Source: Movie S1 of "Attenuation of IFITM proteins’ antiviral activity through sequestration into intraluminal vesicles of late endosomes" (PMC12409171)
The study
The authors ask how CsA, a drug that affects viral entry, acts on the antiviral membrane proteins IFITM1 and IFITM3 in cultured human cells, and where in the cell these proteins are found.

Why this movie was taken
To follow IFITM1 in living cells. A549 cells expressing IFITM1 with a FLAG tag on its extracellular C-terminus were chilled, labelled live with anti-FLAG antibody conjugated to AF647 (green, IFITM1), stained with Hoechst (blue, nuclei), and warmed to 37°C before DMSO or CsA was added. Single panel; each frame is a maximum projection of a confocal z-stack of 10 planes. Stated interval 10 s (the printed clock implies about 10.7 s); clock in mm:ss, 05:01 to 26:41. Scale bar 10 µm.

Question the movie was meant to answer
Where is the labelled IFITM1 over time under this treatment, and does its distribution or brightness change?

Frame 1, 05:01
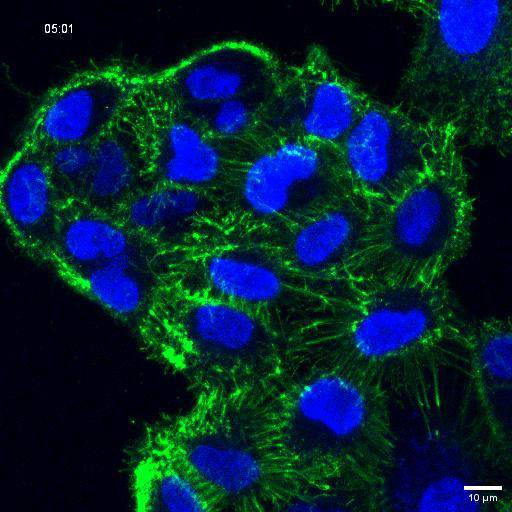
IFITM1 sits mainly on the surface of these A549 lung epithelial cells, which is where it would meet an incoming virus. In other work, IFITM proteins stiffen and bend membranes so that viral and cell membranes fail to fuse. IFITM1 lacks the endocytic motif that sends IFITM3 to endosomes, so it tends to stay at the plasma membrane. Because antibody was bound to the extracellular FLAG tag in the cold, when endocytosis is largely stopped, the signal follows one surface cohort and not newly made protein. Warming restarts membrane traffic, so the test is whether this cohort stays on the surface, moves inward or is lost, under DMSO or CsA.

At 05:01 the cohort still looks predominantly surface-bound. IFITM1 lines the island's free edge and decorates fine, hair-like protrusions, probably microvilli, filopodia and retraction fibres, including long strands between neighbouring cells. Faint threads across nuclei are probably dorsal membrane collapsed onto them by the projection. Most perinuclear cytoplasm is dark, without an obvious cluster of internal vesicles, although small endosomes could hide among the surface puncta. The cell at the upper right carries sparser label, suggesting uneven IFITM1 expression or antibody access. Bivalent antibody might itself cluster IFITM1 and promote its uptake.

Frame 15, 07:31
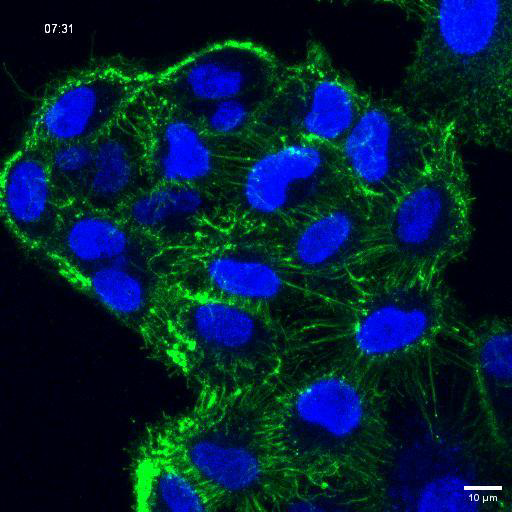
The IFITM1 cohort stays mainly at the cell surface over these two and a half minutes, but the membrane carrying it is being remodelled. Between cells at the island's upper left, a field of fine protrusions reorganises gradually: distinct hair-like threads give way to a looser mesh with more bright dots, while the free edge stays about as bright and continuous as at the start. Warm, active actin probably lets microvilli and filopodia bend, shorten and regrow, carrying IFITM1 with them. The dots could be protrusions seen end-on, IFITM1 patches gathered by bivalent antibody, or early endosomes; the projection cannot separate these.

Elsewhere, the long strands between cells and the densest edge patches largely persist, and most perinuclear cytoplasm is still dark, so there is no sign of bulk uptake. Small shifts in nuclear shape and position fit living, motile cells. The slight dimming, about 5% across the island, is not evidence of IFITM1 loss, since bleaching could cause it.

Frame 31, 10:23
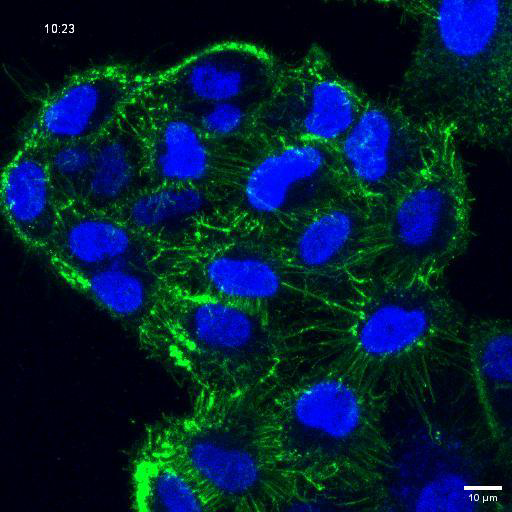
IFITM1 remains largely surface-associated, but its distribution is gradually becoming more punctate. In the protrusion field at the island's upper left, threads thin out and leave separate bright dots, while the free edge there loses continuity and becomes more beaded. This continues the earlier trend, so it is unlikely to be flicker. Microvilli are probably shortening or folding, or antibody-bound IFITM1 is gathering into patches; early uptake beneath the membrane is also possible.

The change is not uniform. Around the right-hand cell where long strands converge, the strands stay distinct and bright dots persist close to the nucleus. These could be strand bases or nearby endosomes; neither dye marks endosomes. Short protrusions also become clearer between two upper-left nuclei, suggesting local membrane rearrangement and not general collapse. Nuclei shift by about a micrometre or less, and the perinuclear cytoplasm gains no obvious large vesicle cluster. Beading alone cannot reveal whether CsA is present.

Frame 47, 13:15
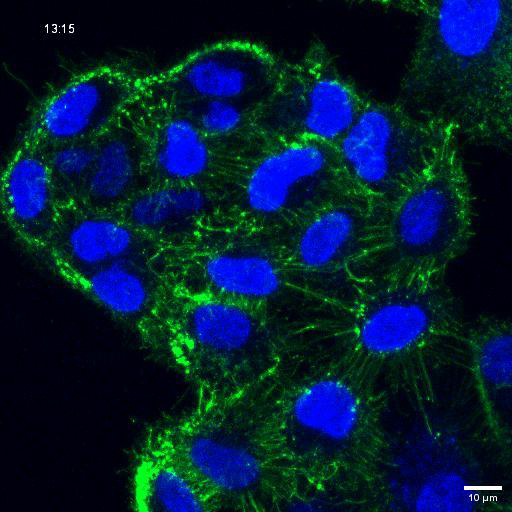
The IFITM1 cohort is still held mainly at the cell surface, about eight minutes into the recording, while the finest membrane structures carrying it keep turning over. In the upper-left protrusion field, many of the bright dots and short threads seen at 10:23 have weakened, leaving a finer, sparser mesh. The short comb of protrusions between two nearby nuclei, which had sharpened earlier, fades again, which fits microvilli that grow, fold and retract as their actin cores turn over.

Longer structures are steadier: strands still converge on the right-hand cell, with dots at their bases, and the dense edge patches remain. Those strands are probably anchored retraction fibres or cell-cell contacts. A few puncta now stand out over or beside nuclei, including the upper-left one, but they could be dorsal membrane dots or early endosomes. Without a growing perinuclear cluster, the local fading is better explained by remodelling, bleaching or focus than by bulk uptake.

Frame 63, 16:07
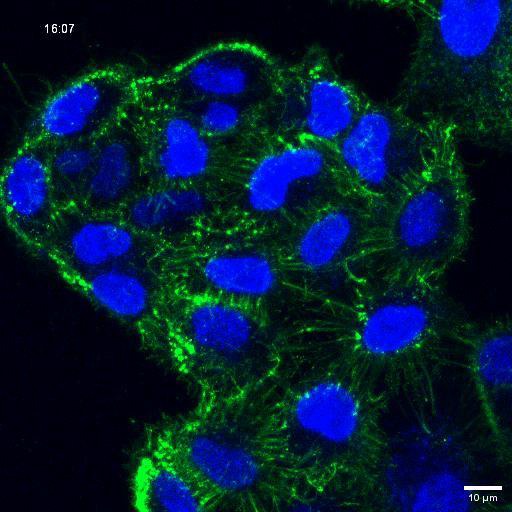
The IFITM1 cohort stays mainly at the cell surface, but a small part now appears to be moving inward. Round puncta accumulate over and around nuclei that were dark at first: the upper-left nucleus carries about nine, against about two in the opening minutes, and the first faint spots appear over the nucleus of the cell at the island's right free edge from about 15:00. These could be early endosomes or patches on dorsal membrane, but spots that gather gradually, in several cells and away from visible protrusions, make slow endocytosis the likelier reading. Bivalent antibody may be encouraging it.

Surface IFITM1 is meanwhile gathering into spots. In the central mesh, short branched threads give way to separate dots, the dense patch beside the lower-left free edge becomes more granular, and the upper rim is clearly beaded. Microvilli shortening or folding, or antibody-linked IFITM1 collecting into patches, would fit this. Fine threads persist over the elongated dim nucleus. Strands around the right-hand cell keep their layout but are fainter, especially those running downward; thinning or bleaching could cause that. No dense perinuclear cluster has formed.

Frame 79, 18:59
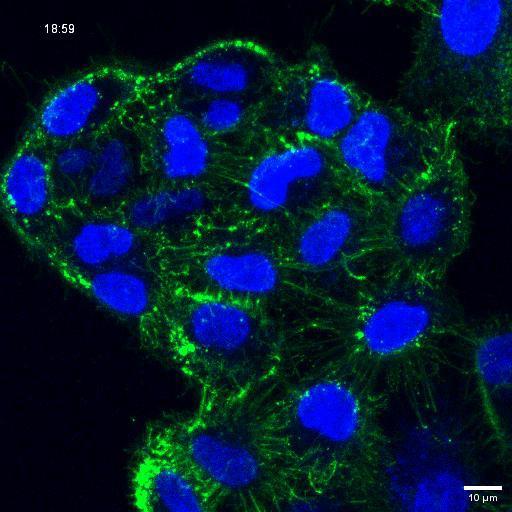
The IFITM1 cohort remains mostly surface-associated, but two processes now run together. Its fine protrusions are rearranged in both directions: in the central mesh some separate spots are again joined by short, straight threads, and in the upper-left field rows of dots give way to a curved, looped network. A strand that has lain across the bean-shaped nucleus since the start, and had become faint by about 16:30, sharpens again by 18:30. It is probably a lasting filopodium or retraction fibre on the dorsal surface that moved back into focus or regained label, and not a newly extended one. Such reversible remodelling fits actin-driven protrusion turnover.

The puncta over and beside nuclei, by contrast, keep building up. The upper-left nucleus holds about eleven, more appear beside the right-hand cell's nucleus and over the nucleus at the island's right free edge, and two bright ones lie over a nucleus near the lower-left clump. Because they increase while the overall signal falls, limited endocytosis is a better explanation than surface folding alone, though dorsal patches cannot be excluded. No dense perinuclear pool has formed.

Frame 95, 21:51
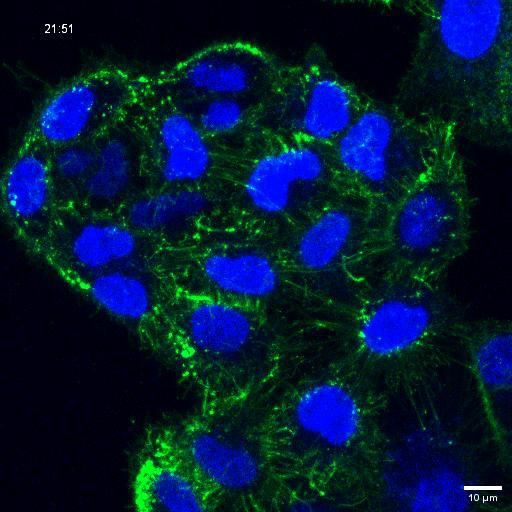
The IFITM1 cohort is still carried mostly on surface membrane, and its fine protrusions keep turning over. The strand across the bean-shaped nucleus stays sharp until about 21:00 and then weakens, but it can still be followed at 21:51, so it has not clearly retracted or broken. In the upper-left field the looped network opens into scattered dots, while in the central mesh short pieces join into a longer curved thread. The clump near the lower-left free edge loosens at its margin into separate granules. Membrane reshaping therefore still runs in both directions.

The build-up of round puncta does not reverse. They become clearer over the upper-left nuclei, over the nucleus at the island's right free edge and, faintly, over the one at the right margin; the count over nuclei is nearly double that of the first minutes. The bright pair over the nucleus near the lower-left clump is no longer there, but other spots lie around that nucleus, as expected if vesicles move within the cell. A small internal pool of IFITM1 is therefore probably forming by slow endocytosis. The puncta around the right-hand cell's nucleus persist without merging into a large cluster, so bulk uptake is not evident.

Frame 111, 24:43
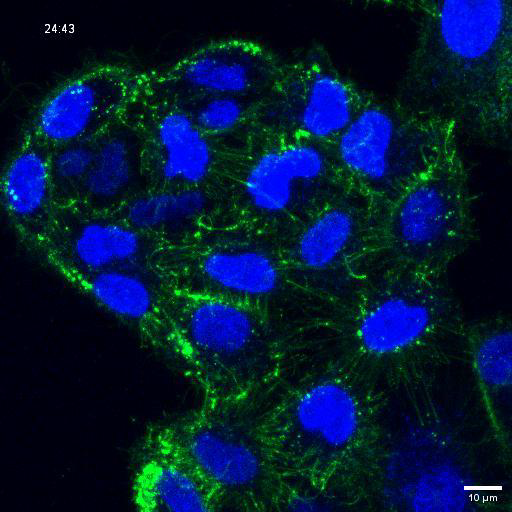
The IFITM1 cohort still lies mainly on surface membrane, but the free edge is steadily breaking into beads. The lower-left edge, a nearly even line at the start, is now a row of separate dots at roughly half its first brightness, a larger loss than the dimming of the island as a whole, and the upper rim remains beaded. The granules near the lower-left edge draw back into a compact clump, so some patches do reshape reversibly, as expected if antibody-linked IFITM1 rides on ruffling, folding membrane. In the central mesh the curved thread bends into a clearer hook, and the strand across the bean-shaped nucleus sharpens again after a faint spell near 22:15, probably as flexible, actin-supported protrusions shift in focus.

Discrete puncta stand out over the upper-left nucleus, in the thread-poor zone beside it, and over and around the nucleus at the island's right free edge, where there were almost none early on. Those ringing the right-hand cell's nucleus persist. Spots that gather away from protrusions while the edge fades suggest that a small fraction of IFITM1 is being taken into endosomes, though dorsal patches could look the same in projection.

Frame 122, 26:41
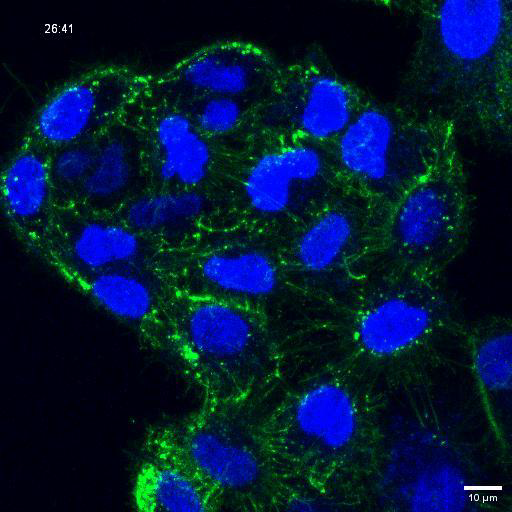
The IFITM1 cohort ends the recording still mainly on surface membrane, with a small pool of puncta that has probably entered the cells. The upper and lower-left free edges remain beaded. In the central mesh the hooked thread opens into a shallower, beaded arc, consistent with a flexible protrusion reshaped by actin, and the strand across the bean-shaped nucleus fades again.

Round puncta stop increasing but do not go away: over the nuclei they are nearly twice as many as at the start. The upper-left nucleus keeps about eleven, slightly fewer than at its peak, and the nucleus at the island's right free edge is ringed by bright spots. Such puncta wander about a micrometre in roughly two minutes, farther than dots fixed in the central mesh, which fits mobile endosomes better than protrusion tips. They stay scattered.

Over nearly 22 minutes IFITM1 becomes patchier, with slow, limited uptake. In the companion movie most surface label turns into bright puncta around nuclei by 16:07, as expected from work in which CsA moves IFITM1 from the plasma membrane toward the Golgi (PMC10296495). This movie is therefore probably the DMSO control. Both movies dim by about 30%, so the dimming is probably bleaching and not a CsA effect.

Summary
IFITM1 is an antiviral membrane protein that acts where viruses fuse. Here, antibody bound in the cold to its extracellular tag marks one surface cohort, which can then be followed as warmed cells resume membrane traffic and actin remodelling. At 05:01 that cohort lines the free edge of the A549 island and coats fine protrusions and strands between cells, while most perinuclear cytoplasm is dark. By 10:23 threads in the upper-left field give way to dots, and from about 13:00 to the end the free edges become steadily more beaded. Protrusions reshape in both directions: dots rejoin into threads, clumps loosen and regather, and a strand lying across one nucleus fades and sharpens repeatedly. Against this, round puncta build up over and beside nuclei, few before about 13:00, clear by 16:07 and nearly doubled by about 22:00, after which they level off. Protrusion turnover and antibody-driven patching probably explain the surface changes, and slow, limited endocytosis the puncta. Nuclei shift and change shape slightly, as expected of living cells.

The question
Labelled IFITM1 stays largely on surface structures from 05:01 to 26:41, and no dense perinuclear pool forms. Its distribution does change, from continuous edges and threads (05:01) to beads and clumps, with a minority in scattered, mobile puncta (16:07 to 26:41). Its signal falls by about 30%, most strongly in the protrusion fields and along the free edge. The companion movie dims equally but looks quite different: puncta are conspicuous around several nuclei by 10:23, and most label is in bright puncta around nuclei from 16:07. That matches published relocation of IFITM1 from the plasma membrane toward the Golgi under CsA (PMC10296495), and the supplement lists the DMSO movie first, so this is probably the DMSO control. The comparison then suggests that CsA speeds and enlarges an uptake that is slow without it. It rests on one field per condition, and maximum projections cannot separate dorsal spots from endosomes.

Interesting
1. Cells at the right margin retain a straight, sharp line of IFITM1, probably a cell border, which keeps nearly 90% of its contrast while protrusion fields lose over a third of their signal (05:01 to 26:41). Junctions may hold IFITM1 more stably. Confidence is low to moderate; photobleaching recovery at borders and protrusions, with a junction marker, would test it.

2. Puncta gather over and around several nuclei from about 14:00 and persist at 26:41, most clearly in the upper-left cell and the cell at the right free edge, where threads are few. Some IFITM1 probably enters endosomes even without CsA, perhaps because bivalent antibody crosslinks it. Confidence is moderate; acid stripping of surface antibody, EEA1 staining and monovalent Fab labelling would test this.

3. IFITM1 strongly outlines thin protrusions, which could reflect a preference for curved membrane or simply more membrane per pixel there. The enrichment in the image is clear, but its cause is uncertain. A neutral membrane dye would give the IFITM1-to-membrane ratio, and mutating the amphipathic helix would test curvature sensing.

